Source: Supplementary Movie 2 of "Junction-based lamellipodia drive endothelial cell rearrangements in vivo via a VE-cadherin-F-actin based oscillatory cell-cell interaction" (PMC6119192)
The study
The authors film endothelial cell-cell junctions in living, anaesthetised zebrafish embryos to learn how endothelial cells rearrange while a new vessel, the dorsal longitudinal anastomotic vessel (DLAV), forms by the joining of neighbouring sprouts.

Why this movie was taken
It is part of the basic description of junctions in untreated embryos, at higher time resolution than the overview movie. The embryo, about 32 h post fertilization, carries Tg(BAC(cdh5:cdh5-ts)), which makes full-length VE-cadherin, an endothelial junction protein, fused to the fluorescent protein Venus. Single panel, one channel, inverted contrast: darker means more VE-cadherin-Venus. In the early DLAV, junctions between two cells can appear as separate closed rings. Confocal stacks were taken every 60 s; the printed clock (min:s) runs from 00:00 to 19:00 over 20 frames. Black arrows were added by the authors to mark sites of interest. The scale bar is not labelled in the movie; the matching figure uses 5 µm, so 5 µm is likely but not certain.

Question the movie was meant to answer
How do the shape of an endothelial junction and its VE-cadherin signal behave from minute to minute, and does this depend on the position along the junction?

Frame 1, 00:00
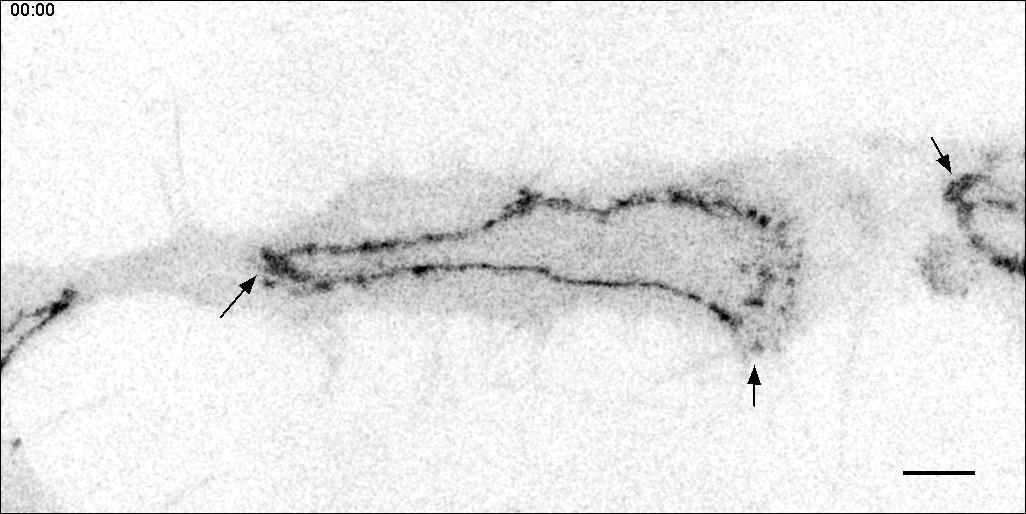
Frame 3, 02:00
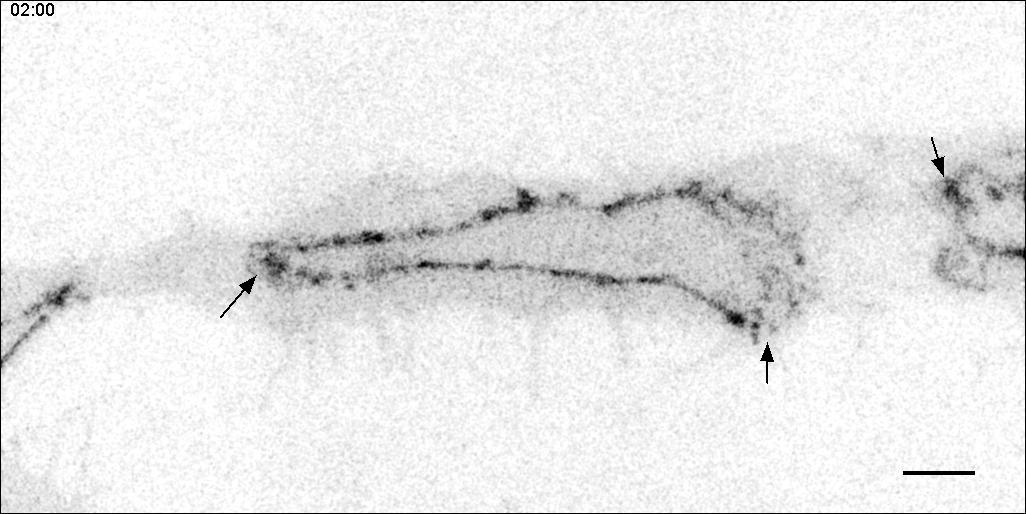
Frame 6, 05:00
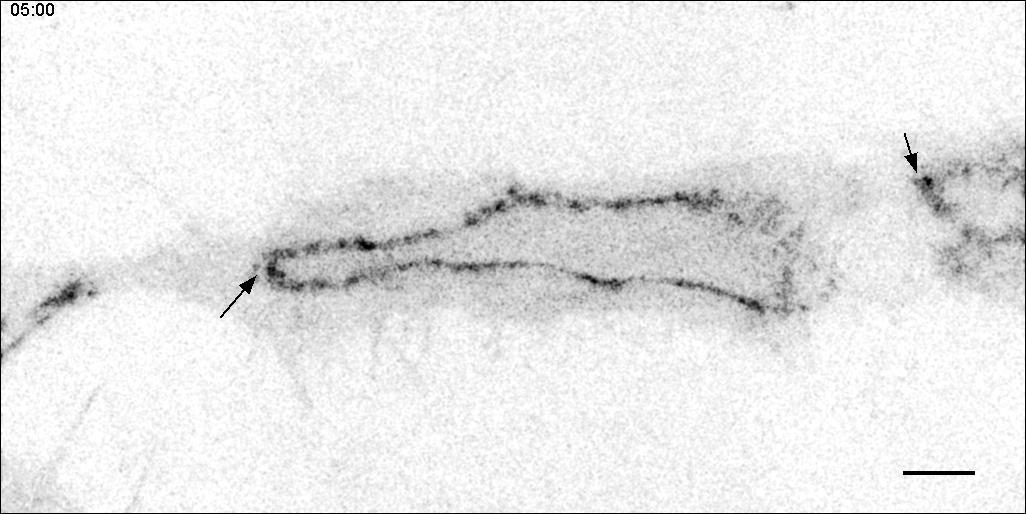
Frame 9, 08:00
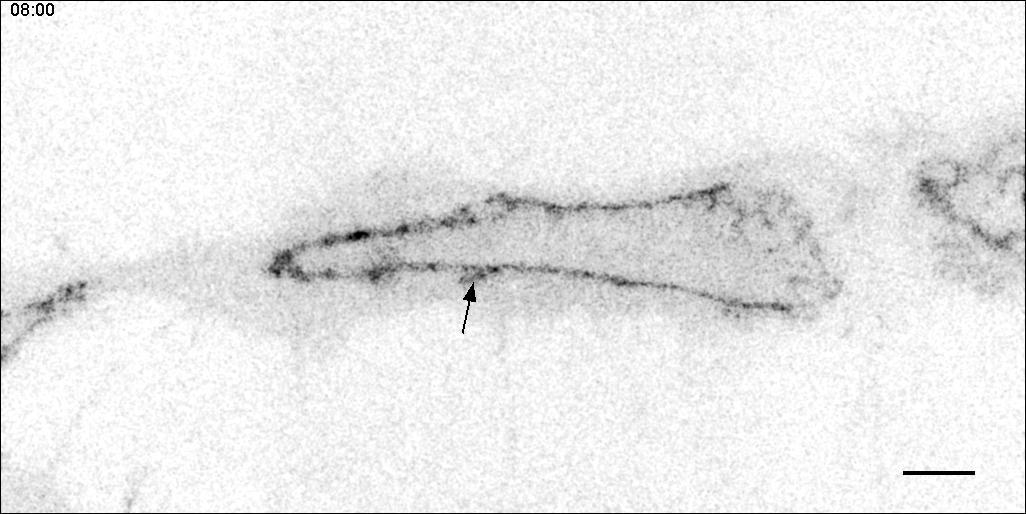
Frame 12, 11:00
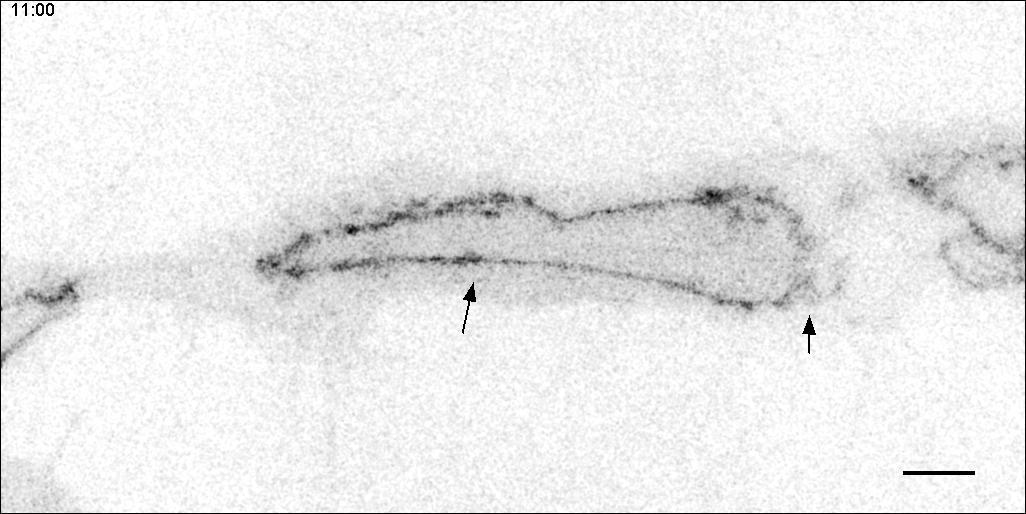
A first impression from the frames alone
The widest part of the ring moves from the broad-pole half to the middle and narrow-pole half. Frames: at 00:00 the ring is a wedge, roughly 7 µm wide near the broad pole and about 3 µm wide in the narrow half (if the bar is 5 µm). By 19:00 the order is reversed: the stretch near the former broad pole is about 3 µm wide and the narrow half about 5-6 µm. The side that later folds moves inward near the broad pole and bows outward toward the narrow pole. Ring length changes far less than this redistribution of width. Inference: the cells may be moving enclosed contact area along the ring, with tension closing one end while slack is taken up at the other. A nucleus, cell body or early luminal fluid shifting beneath the contact could do the same. The notes treat the fold and the bowing as local events; they may be two ends of one whole-ring change. Rotation of the ring about the vessel axis in projection is the main alternative.

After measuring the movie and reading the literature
Junction ring narrows at its wide end
Over 19 minutes one ring-shaped junction between vessel-lining cells in a zebrafish embryo lost about half its width at its broad end while its narrow half widened, but the two ends clearly swapped rank only in the last frame and the gain covered less than half of the loss.

The tests that would decide this finding, three-dimensional tracing and an apical, luminal or myosin marker, cannot be run on this file, and the account rests on one ring.

A young vessel segment in the zebrafish trunk carries a ring of VE-cadherin where two endothelial cells overlap. The first reader saw the ring's widest part move from the broad-pole half to the middle and narrow half, and suggested that enclosed contact area is moved along the ring.

Much of the shape change is real. Tracing both sides in all 20 frames shows the broad end falling from 7.5 to 3.9 µm and the narrow half rising from 2.5 to 4.1 µm, if the bar is 5 µm. The trends survive every tracing setting. The upper cell outline stays roughly fixed while the upper ring line shifts by 2-3 µm in opposite directions in the two halves, which excludes drift.

The reversal itself is weaker than stated. The narrow-half band is clearly wider than the broad end in 1 of 20 frames, and ties in one other; the broad half keeps the larger area in 20 of 20. In the last frame the widest points, near x 470 and x 620, tie at 5.0 µm. Faint second lines blur the broad tip at that time.

Transfer of area is not established. The narrow half gains 12.9 µm² against a loss of 30.2, and the sum falls about 13%. The sum is similar at the start and at about 10 min, but from frame 5 to 9 both halves grow, and step changes are unlinked (rho 0.07), although noise limits that test. Late on, a dense fold moves inward near the broad pole.

Rotation in projection was the chief worry, as maximum projections were used. A simple cylinder model, with an outline partly set by hand, does not reproduce the widths. The midline does tilt, so some twist is likely.

None of 5 other movies opened shows the change, and none is a fair test; Movie 5's ring loses much of its outline instead.

The source paper uses this movie for protrusions at the broad pole, and I found no ring width or area in the parts read. The nearest paper opened, PMC11564304, reports rings in this vessel that grow with intermittent shrinkage and constrict locally with myosin pulses. Paired widening and narrowing within one ring is what remains new, in one case. I judge local narrowing plus separate widening most likely (about 55%); contraction as its cause is inferred, not seen.

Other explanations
1. Transfer of enclosed area along the ring (first reader), about 15%. Needs conserved area and opposite, coupled changes. For: sum 136.9 in frames 1-3 and 135.1 in frames 10-12. Against: only about 43% of the final loss is matched; from frame 5 to 9 both halves grow (narrow 42.4 -> 49.2, broad 87.0 -> 91.8); step changes are not anti-correlated (rho 0.07, p 0.79), nor are residuals (rho 0.19, p 0.42); the sum wanders between about 129 and 141 µm² before frame 13. Tracing noise of about 2.2 µm² per half weakens the step test. Decisive 3D area test cannot be run.

2. Rotation or twist in projection, about 12% as the main cause. For: Methods state maximum Z-projections; the midline moves up about 1.3 µm at left and down up to 1.7 µm at right. Against: a simple cylinder model predicts late widths of 7.7 µm at x 730 (seen 4.0) and 2.4 at x 430 (seen 3.8); arc-corrected areas still change, narrow 42.8 -> 55.4 and broad 102.5 -> 70.4. The model assumes a round tube and outline values I partly set by hand where arrows interfere. Depth cannot be tested.

3. Nucleus, cell body or fluid moving beneath the contact, about 13%. No bulge moves in the cell outline, but there is no marker: untested.

4. Tracing error from fading and double lines as the main cause, about 5%. Unlikely for x 390-490 and 690-720; may contribute at the broad tip and to the last-frame reversal.

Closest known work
Nearest: PMC11564304 (opened; text only). Same vessel and lab; luminal-pocket size within rings measured over 4 h grows with intermittent decreases, and Myl9a pulses accompany local constrictions that straighten junctions. What is left as new: within one ring, one half widens over minutes while the opposite end narrows, which the passages read do not describe.

PMC8380458 (opened by keyword): in rasip1 mutants some rings elongate but collapse laterally. Differs: mutant, whole ring.

PMC11550478 (opened by keyword): contractility in patch-to-ring opening; part of rings collapses in rasip1 mutants. Differs: mutant, no paired widening.

PMC6119192 (source, opened): JBL and junction elongation.

PMC12848307 and PMC6240100: abstracts only.

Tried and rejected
Stage drift. Tracing settings and edge choice as the cause of the trends. Rotation alone on a cylinder. Minute-scale opposite coupling of the halves: not found, with limited power. Movie 5 as a replicate. On recheck I withdrew full confirmation of the reversal, because it is clear in only 1 of 20 frames, and a strict two-phase account, because the split was post hoc and the halves rise together in frames 5-9.

